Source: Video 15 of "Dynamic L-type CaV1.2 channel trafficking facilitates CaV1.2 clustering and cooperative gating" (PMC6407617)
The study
The authors express fluorescently tagged CaV1.2 channels in tsA-201 cells (derived from human embryonic kidney cells), film them live at and near the plasma membrane and inside the cell, and test the role of microtubules and actin filaments.

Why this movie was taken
It is part of the description of how CaV1.2-containing structures behave near the cell surface. The cell expresses CaV1.2 tagged with red fluorescent protein (red) plus the accessory subunits α2δ and β3. It appears to be a vehicle-treated control, though the caption does not say so. TIRF microscopy lights only about the lowest 100 nm of the cell, so brightness depends on both the amount of channel and its closeness to the coverslip. Single panel. Cyan arrows mark the region the authors single out; the caption mentions one blue arrowhead on a larger ovoid structure, but two arrows are visible. The printed clock runs from 0.0 to 299.4 s, roughly 0.6 s per distinct frame. Scale bar 2 µm. Whether the cell was photobleached beforehand is not stated.

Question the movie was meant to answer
How do CaV1.2-containing structures near the plasma membrane move and behave relative to one another over about 5 min?

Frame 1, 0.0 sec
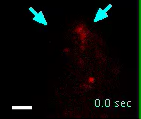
CaV1.2 is the pore-forming subunit of the L-type calcium channel. It is made in the endoplasmic reticulum, where the β subunit favours its export and, in cell lines, protects it from proteasomal degradation (PMC8197997), while α2δ promotes its surface expression. From other work, channels then leave the Golgi in carriers that kinesins move along microtubules, and endocytosis feeds some into recycling endosomes that use microtubule or actin routes (PMC8197997); cortical actin can also tether or corral carriers near the membrane. This tsA-201 cell carries tagged CaV1.2 with both subunits, and TIRF reports only channels within about 100 nm of the coverslip, so the movie can test whether these structures stay put, travel, or meet and separate.

At the outset the channel is unevenly distributed. A faint, grainy signal fills the tapering footprint of the cell, probably dispersed channels or weak background from deeper ER. The largest amount of CaV1.2 sits near the tip, in two abutting patches that trail inward as a fainter string about 2 µm long, which could be a cluster of carriers or a tubular compartment. The brightest single spot is a compact punctum deeper in the footprint, and a dimmer one sits alone at the cell's flank, each plausibly a vesicle, endosome or membrane cluster. A single frame cannot separate these, nor tell inserted channels from docked ones.

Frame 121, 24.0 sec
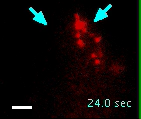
CaV1.2 carriers run both inward and tipward while structures gather at the cell tip. A body behind the tip flares at 1.8 s and has become a thin curved string by 3 s. A punctum then leaves the string's inner end and travels inward about 1.9 µm between 4.2 and 6.6 s, near 0.8 µm/s, which suggests a motor on a microtubule. By 12 s the tip consists of several discrete puncta, favouring separate carriers over one tubule. It brightens over the next 5 s into a dense, lobed mass with a short spur toward the apex, and by 24 s two puncta lie just behind it.

The deep punctum stays within a few tenths of a micron for about 14 s, as if tethered, and brightens from 9 s on. It then seems to advance in a relay: a second punctum lies about 1.5 µm ahead by 15.6 s, pauses, and runs on another 1.5 µm between 18 and 20.4 s, while the deep one creeps forward and appears to take the vacated place. Identities across these steps are inferred.

The diffuse footprint signal grows less than the tip's, so a whole-cell focus shift is unlikely to explain the gain. Arrival of channels, or the tip settling onto the coverslip, could. Clustering need not mean fusion or insertion: no punctum clearly spreads into the membrane.

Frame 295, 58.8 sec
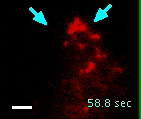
CaV1.2 structures at the tip keep rearranging as a cluster, while a bright carrier leaves the flank and runs inward to become the deep ovoid. The tip mass, with its spur drawn in, broadens from roughly 1 to nearly 2 µm, opens into lobes by 35-41 s, then closes into a triangle. Such reversible lobing fits separate compartments jostling in a confined zone, perhaps held by cortical actin.

Along the flank, puncta keep to a row about 2 µm long, repeatedly linking and separating. At 43.2 s the row's tipward end brightens. The bright body passes down the row, bridges to a neighbouring rod at 45.6 s and is a compact ovoid deep in the cell by 47.4 s: just over 3 µm in 4 s, about 0.8 µm/s. It then creeps back nearly 1 µm tipward by 53 s and stops, gaining a connected tail by 59 s. The neighbouring rod had itself moved over 2 µm tipward from 30.6 to 36 s, then about 1 µm back by 42 s. Such runs, pauses and reversals are what opposing kinesin and dynein produce on shared cargo in other systems (PMC10662051), though no motor is shown here.

The diffuse signal also rises across the footprint, through recovery from an earlier bleach or the cell base settling closer to the coverslip.

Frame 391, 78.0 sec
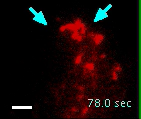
CaV1.2 structures behind the tip now appear to supply the tip cluster, with the deep ovoid as a stationary source. The ovoid curls into a hook at 62 s and condenses by 65 s. Its bright area falls by almost half between 67.8 and 69 s, just as a punctum appears ahead of it, and small puncta line the 3 µm path to the tip. That punctum reaches another on the path by 69 s; the latter had sat still since about 59 s, so not every body there need be a fresh bud. By 71 s the puncta nearest the tip form a short string, and by 75 s this is continuous with an enlarged tip mass. The sequence suggests carriers budding from a sorting compartment and following a shared track, probably a microtubule.

Along the flank, an elongated body gives way to one nearer the tip, which is bridged to the tip mass from about 74 to 77 s but separate again by 78 s: transient contact, not lasting fusion. The tip mass also keeps a new sideways arm from 71 s. Its confinement is therefore leaky, with exchange likely.

The punctum beside the ovoid at 78 s is not another release. It enters from the opposite flank at 76.8 s and covers about 1.4 µm in 1.2 s, a fast, probably motor-driven run.

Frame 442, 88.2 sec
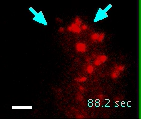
CaV1.2 structures are now separating and joining behind the tip, and the tip cluster is losing material rather than just gaining it. The punctum beside the ovoid at 78 s becomes a pair that drifts toward the tip. By 86 s the pair has closed into a short bar, and by 88 s one bright round body about 1 µm wide sits there. That fits endosome-like compartments docking or fusing, but the abrupt brightening suggests added channels or movement closer to the membrane, so simple fusion isn't proven.

The ovoid meanwhile strings out into a chain by 83 s and four puncta by 86 s while it shrinks, supporting its role as a sorting hub. The outermost was already nearby at 78 s, so not all are buds. Two have joined into an elongated body by 88 s.

The tip mass loses its inward lobe by about 82 s, and its sideways arm pinches off by 86 s, then dims. Channels may be leaving, dispersing or lifting out of TIRF range. The flank pair stays put, briefly bridged, as if tethered.

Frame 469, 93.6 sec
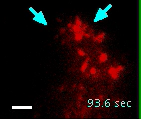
CaV1.2 compartments come apart, move and rejoin within seconds, and one delivers material to the tip. The round body behind the tip lengthens at 88.8 s and advances with a thin tail, nearly 1 µm in about 2 s, then stays as the tip's inward lobe. That speed suggests a motor pulling on the membrane, probably along a microtubule. A rod comes into view about 1 µm behind it. The rod is already separate when first visible, as a dim spot at 88.8 s, and then barely moves, so it may be a part left behind or an independent compartment that rose into TIRF range. The earlier round body could therefore have been one compartment that divided or two that overlapped.

Deeper in, a short crosswise bar turns and creeps just over 1 µm tipward, touching a nearly stationary punctum at 90.6 s and passing it as a rod, so contact need not mean fusion. The outer-flank body becomes larger and brighter by 91.8 s, after a punctum appears beside it at 90.6 s, a likely capture of unknown origin. Meanwhile the near-tip flank pair breaks up and dims, through dispersal or retreat from the membrane.

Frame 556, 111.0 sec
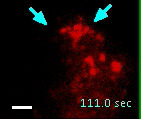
CaV1.2 structures behind the tip first advance and empty out, then a new body builds up and moves away from the tip. The rod moves about 1 µm tipward and joins the punctum ahead of it as one elongated body at 95.4 s. That body then thins into a faint streak, which slides tipward to within about 0.5 µm of the tip mass by 97.2 s and is gone 0.6 s later: probably delivery, though dispersal or lifting out of TIRF range would look alike. Faint puncta reappear behind the tip from 98.4 s. One seen at 102.6 s, if it is the same body, brightens, elongates and creeps about 1 µm inward in 8 s, until it abuts the stationary punctum at 111 s. That suggests slow, probably microtubule-based inward movement with added channels or closer approach to the membrane. Traffic here is therefore probably bidirectional.

The stationary punctum has not moved measurably in 17 s, so it is firmly tethered. The inner-flank body keeps its place but shrinks, while the outer one rounds up.

The tip mass condenses to a triangle by 102.6 s and joins puncta on the far flank. By 111 s it has lost most of its apical spur and opened into arms with an inward tail: redistribution, without clear insertion.

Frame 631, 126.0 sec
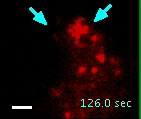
CaV1.2 structures meet and part again around a firmly held compartment, while one large store disappears from the flank. The inward-moving body links to the stationary punctum by 112 s as one elongated body. By 115.8 s a rounded body remains there, with a smaller punctum about 1.4 µm away. This may be docking with partial transfer, but passing overlap is possible. The held body keeps its position to 126 s, now about 32 s, supporting a stable tether.

New puncta then line up behind the tip. One, if it is the same body, waits at the far flank until 119.4 s and runs about 1.5 µm in 2 s to lie just behind the tip by 121.2 s; others sit between it and the held body, a loose column by 123 s. At 126 s the tip mass is denser, with a renewed inward tail where the column's front had been, so delivery has probably resumed, though vertical movement could contribute.

The outer-flank body, bright until 124.2 s, fades over about 2 s to two dim puncta; the tipward one matches an earlier satellite. The signal around it never rises as it fades. Retreat from the membrane or rapid departure therefore seems likelier than insertion, though a brief or distant spread could be missed.

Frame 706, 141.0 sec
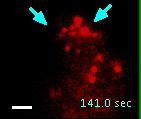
CaV1.2 compartments at the same depth behave differently: one travels while its neighbour is held. One of two side-by-side deep puncta leaves after 126 s and, if it is the same body, covers about 3 µm to reach the inner edge of the tip mass by 133.8 s. It goes in steps: just over 1 µm in the first 1.2 s, a pause of about 2.4 s, then a further jump and a slower approach. Fast bursts broken by pauses suggest motor-driven delivery, probably along a microtubule with intermittent capture. The other barely moves for 15 s. A newcomer below it, present from 128.4 s, edges closer, touches it at about 136 s and is distinct again by 138.6 s: docking or kiss-and-run is possible, but lasting fusion isn't.

The outer flank regains a bright, round body, growing from its dim puncta by about 134-136 s. This favours retreat and return or local refilling, and weakens insertion as the reason for its earlier loss.

The tip mass reopens into lobes, becomes densest at 138 s, about 4 s after the carrier arrives, and then within 3 s breaks into an apical body, a broad lateral one and scattered far-flank puncta. The gain fits delivery plus packing, and the breakup fits redistribution among docked compartments, though vertical movement could add to both.

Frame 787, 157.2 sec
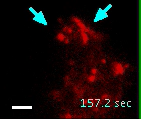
CaV1.2 compartments are again being drawn into the tip, this time as an elongated carrier that turns to align with the cell's axis. A punctum behind the tip advances just under 1 µm by 143.4 s and seems to join the tip group. A short crosswise bar is present by 149.4 s. If it is the same body throughout, it curves, swings into an axial rod by 154.2 s and abuts the tip by 157.2 s, about 1.2 µm in 8 s. Pivoting before joining suggests one end was pulled, probably by a microtubule motor, while the other stayed tethered.

The tip mass meanwhile narrows from several lobes into a strip, which with the rod makes a continuous line nearly 3 µm long. Tubulation is plausible, but end-to-end contact is not excluded. Far-flank puncta dim, then a brighter group rebuilds there.

The deep pair stays distinct as its gap narrows from about 1 to 0.7 µm, so prolonged proximity has not produced fusion. The inner-flank body dwindles to a small punctum while the outer one enlarges, though transfer between them is not seen.

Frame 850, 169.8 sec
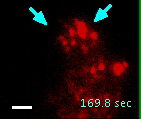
CaV1.2 compartments at the tip first pack together, then a ring of smaller ones builds around the packed core. The strip and rod shorten and thicken into a lobed mass by 161.4 s and a dense ovoid about 1.8 µm long by 169.8 s, so their line was probably end-to-end contact or a tubule that collapsed. A punctum about 1 µm behind the tip at 159.0 s is gone as the mass swells, a possible delivery. A thin inward tail at 163.8 s and separate puncta on both sides and behind by 169.8 s suggest renewed release, though some could be rising into TIRF range.

The deep pair closes up from 157.8 s, and by 160.2 s only one punctum remains, at the held site. The pair's combined signal has meanwhile dropped by roughly 40%, which favours departure or retreat of one over simple fusion, although a merged body sinking slightly would look alike. The survivor nearly vanishes by 162-163 s without shifting. It rebrightens by 166.8 s, as a small punctum comes in from beside it and joins, so capture probably rebuilds the site. The neighbour seen beside it from 168.6 s is most likely the inner-flank punctum, brighter and slightly deeper than before. The outer-flank body joins its satellite, then rounds up with the satellite still distinct, again suggesting contact without lasting merger.

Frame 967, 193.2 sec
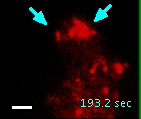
The held CaV1.2 compartment now appears to feed a thin tubule that arches tipward and back to its neighbour. It keeps its place and fattens until 181.8 s, then by 185.4 s has divided into a basal punctum and a tipward bud, while the neighbour grows a faint tipward tail. By 189 s a beaded curve spans the gap, and by 193.2 s it is a dim arch nearly 3 µm long, with a small bright body at each foot. The held body shrinks as the arch appears, which fits membrane being drawn out of a tethered endosome-like compartment, probably by motors on a bent microtubule. Carriers lined up on one track could look the same, and continuity doesn't prove channel exchange.

The outer-flank store extends an arm toward that neighbour at 173.4 s. By 174.6 s the arm is a separate fragment between the two, and by 177.6 s it and the dimmed neighbour form one short bar. Fission from the store followed by capture would fit, and would account for some of the store's later loss of size.

At the tip, the lateral body joins the core by 173 s. The smaller puncta of the ring thin out, return at about 175 s and are fewer by 180 s, so they may be moving in and out of TIRF range rather than being released. The mass then packs into a triangle by 189 s, leaving a far-flank body separate.

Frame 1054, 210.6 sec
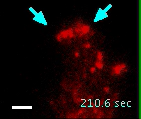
The arched CaV1.2 structure breaks up and its material gathers into a new compartment between its feet. The limb from the held body fades by 196.2 s, and by 199.2 s three puncta remain: the held body, its neighbour and one at the crown. The crown body brightens by 202.2 s, which fits tubule fission or retraction, although carriers on one track remain possible.

The crown body becomes a rod by 204.6 s, stretches tipward into a tapered spike about 2 µm long by 207.6 s, then is two linked lobes at 210.6 s. This suggests motor pulling against an anchored base, followed by retraction or incipient fission. The held body barely moves, but leans toward the rod and is joined to its base by a thin bridge for much of 205-210 s. The neighbour dims out at about 204 s, yet a punctum is back at almost the same place at 206.4 s and lost again by 209 s. Dipping in and out of TIRF range is therefore likelier than joining the rod.

At the tip, a lobe shifts about 0.7 µm toward the far flank, links with the body there, then separates from the core. The core meanwhile shrinks and dims, and two puncta appear behind it, so channels are being redistributed and perhaps exported inward, though retreat from the coverslip could explain some loss.

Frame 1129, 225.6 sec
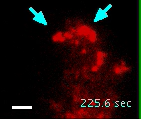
CaV1.2 carriers resupply the tip, while the deeper compartments link and part without blending. The nearer of the two puncta behind the tip elongates by 213.0 s and is gone by 215.4 s, when an arm appears on the tip core just under 1 µm away. If it is the same body, its speed of about 0.4 µm/s fits motor-driven delivery, probably along a microtubule. This weakens my reading of both puncta as inward export. The other fades in place, by dispersal or retreat from the membrane.

The arm stays distinct enough to separate partly at 223.2 s, so it has probably docked rather than mixed. The core also enlarges. The far-flank body strings out into beads, then rebuilds slightly farther out.

The held body joins the two lobes as a curved rod at 213.0 s; the rod curls, becomes three linked lobes, and leaves a separate punctum by 223.2 s. That punctum lies within about 0.3 µm of the original site, supporting a persistent tether and reversible contact, though repeated fusion and fission could look alike.

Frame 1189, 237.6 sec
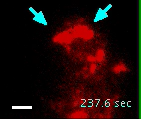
CaV1.2 stores at the tip grow toward each other and close into one mass. The core and the far-flank body both enlarge through the interval. A small punctum lies at the inner edge of the gap from 231.6 s, wedges between the stores at 233.4 s, and is lost in a continuous bow 4 µm wide by 237.6 s. Its source is unclear. Another punctum sits about 1 µm farther back at 229-231 s, but one is at nearly the same place again at 232.2 and 234 s, so a run from there to the gap is not established. Capture of a nearby carrier is plausible, yet one small body cannot explain the gain, and closer membrane contact may contribute. A short inward tail on the bow at 237.6 s could be a carrier arriving or leaving. The earlier docked arm is no longer distinct, but the saturated signal hides internal boundaries, so fusion isn't shown.

Deeper in, the rod condenses into a stationary ovoid, leaving the held body dim but within about 0.5 µm of its site. The held body then rebrightens as a short rod, and a new lobe joins the ovoid: separation, then local rebuilding around persistent anchors.

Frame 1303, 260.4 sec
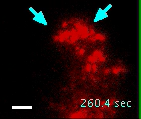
CaV1.2 compartments at the tip have docked rather than blended. By 241.2 s the continuous bow reopens into core and far-flank stores, then closes again by about 244 s. The inward tail is lost as the gap opens, so it left no lasting addition.

A new arm then assembles beside the core. A dim punctum, if the same body, advances about 0.5 µm by 245.4 s, pauses, and is linked to a growing lateral body by 252.6 s. Transport followed by capture, perhaps on cortical actin, would fit. The arm nearly detaches at 256.8 s, and by 260.4 s the mass looks looser, with puncta around it.

The outer-flank store sheds a bright punctum at about 240 s. It sits just under 1 µm away for some 6 s, as if caught, and is gone at 247.2 s, shortly before the store puts out a lobe toward the same spot: fission followed, possibly, by recapture. The store later dims, with a punctum inward of it, through either release or retreat from the membrane.

Deeper in, a newcomer joins the held body in a fork by 249 s and thickens it by 256.8 s. Two parallel short rods then remain, suggesting reversible contact around a persistent tether. The ovoid thins to a spike, then rebuilds with its lobe.

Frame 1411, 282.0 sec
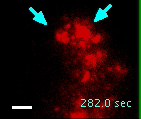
CaV1.2 compartments at the tip resolve back into separate stores, while the deep material is drawn out inward and then divides. The punctum behind the tip is gone by 264 s, when an inward lobe juts from the core just under 1 µm away. A separate punctum sits just behind the core by 271 s, dims by 278 s, and a bright body touches the core at 282 s. This looks like docking and release rather than one-way delivery. A gap between core and far-flank body is open by about 272 s, and the lateral body stays distinct, again favouring docked compartments over fused ones.

Deeper in, one of the two parallel rods becomes a bridge between the ovoid and the held body by 264 s, an early contact that does not merge them. The ovoid then opens into a loop, then a hook. The held body stretches into an axial rod about 1.5 µm long, forms a tapered tail of the ovoid by 278 s, and is separate again by 282 s. If it is the same body, it now lies nearly 1 µm deeper, so its tether has probably slipped or let go; I overstated its permanence. Inward motor pulling followed by fission would fit, though overlapping carriers could look alike. The outer-flank store thins and dims, perhaps by dispersal or retreat.

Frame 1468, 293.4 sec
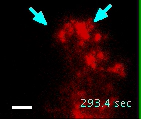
CaV1.2 compartments at the tip dock and release again, while the deep held compartment finally leaves. A bridge links the lateral body to the core at 283.8 s and becomes a thick arm by 285.6 s. It thins by 287.4 s, and by 289.8 s the lateral body is round and separate, almost where it began. Brief channel exchange is possible, but lasting fusion is not. The core narrows and the far-flank body shrinks to a dim arc, through dispersal or retreat from the coverslip.

Deeper in, the held body dims and curls by 285.6 s, then brightens into a crosswise bar by 287.4 s, shifted slightly inward and toward the far flank. By 288.0 s it has given way to two small puncta about 0.5 µm farther toward that flank. The more tipward one is still visible at 289.2 s and gone at 289.8 s, with no visible halo. Fission with sideways departure, or a rise out of TIRF range, therefore fits better than insertion, and supports a released tether. The ovoid keeps its place, forks, then condenses while its lobe separates.

The outer-flank store rebuilds from dim beads, starting before the held body disappears, so local refilling or reapproach to the membrane is the likelier source.

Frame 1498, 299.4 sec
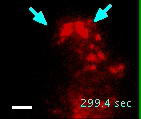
The deep CaV1.2 ovoid is now dividing in both directions along the cell axis, which supports its role as a sorting hub. It loosens into a lobed ring by 295.2 s. By 296.4 s it has left a basal punctum about 1 µm deeper, which then barely moves, as if tethered. A tipward spike at 297.6 s gives way to a separate punctum by 299.4 s, about 1 µm ahead. Motors pulling membrane from an anchored compartment, followed by fission, would fit, though clustered carriers simply separating could look alike. Its neighbouring lobe touches it yet stays distinct.

At the tip, the far-flank body fills from a dim arc into a dense store within about 3 s, with no carrier seen arriving. Local regathering or reapproach to the membrane is therefore likelier than delivery, so its earlier dimming was probably not permanent loss. A narrow gap still separates it from the core.

Over five minutes, CaV1.2 compartments repeatedly pause, travel, touch and part; lasting fusion or membrane insertion is never clearly shown.

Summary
From other work, CaV1.2 reaches the surface in carriers that kinesins move along microtubules, with recycling routes on microtubules and actin (PMC8197997). Here the channel sits in a few dim bodies at 0 s. The tip brightens between about 12 and 17 s into a store that persists in changing form to 299.4 s; the arrows flank it, so it may be the central ovoid junction of the caption. Behind it, puncta and rods travel 1-3 µm in short runs with pauses, both inward and tipward: about 0.8 µm/s inward at 4-7 and 43-47 s, about 1 µm/s tipward in the burst after 126 s, 0.4 µm/s at 213-215 s, and only 0.1 µm/s inward at 103-111 s. Other bodies stay within a few tenths of a micron for 14 to 30 s, as if tethered. The deep ovoid arrives from the flank by 47 s and appears to shed pieces (67-86 s); a later one divides at 295-299 s. The tip stores close into one bow by 237.6 s, reopen at 241.2 s, close again, and are parted by a gap at the end. The outer-flank store fades over 124-126 s and is back by 136 s. Motors, tethers and compartment identity are inferred.

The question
Partly. CaV1.2 structures alternate between holding still, creeping and short directed runs, mostly along the cell axis and in both directions. They repeatedly touch, elongate, split and rejoin. The clearest evidence is the inward run at 43-47 s, ovoid shrinkage as a punctum appears ahead of it at 68 s, a deep pair staying distinct at 157.2 s, closure and reopening of the tip stores at 237.6-241.2 s, and ovoid division at 295.2-299.4 s. The authors present the movie as fusion and fission; splitting is well supported, whereas joining could equally be reversible docking. Saturation, 0.6 s jumps and vertical movement in the TIRF field leave membrane fusion, channel exchange and surface insertion unresolved. Without drugs here, cytoskeletal control is untested.

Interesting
1. CaV1.2 bodies reoccupy the same deep site: one lies within roughly 0.5 µm at 93.6, 157.2, 237.6 and 299.4 s, although the held body left near 290 s. At 162-167 s the site almost empties and refills as a newcomer joins. The anchor may belong to the cortex or a microtubule crossing rather than the compartment. Moderately sure of the recurrence, unsure of its cause; label microtubules and actin, then depolymerise each.

2. The outer-flank and far-flank stores dim and refill in place, without a visible carrier at 293-299 s, and nothing around the outer store brightens as it fades at 124-126 s. The compartments may rise and sink, or gather material from nearby. Moderately sure; use alternating TIRF and widefield imaging, or photoconvert one store.

3. The diffuse CaV1.2 signal rises about fourfold in the first 100 s and then changes more slowly. The study's post-bleach TIRF cell climbs on a similar time course, whereas its cell shown without a bleach slowly fades, so this recording probably follows a bleach. If so, the dark start is not an empty membrane and part of the tip's growth is replacement. Sure of the rise, moderately sure of its cause; check the recording's bleach history and add a membrane marker.

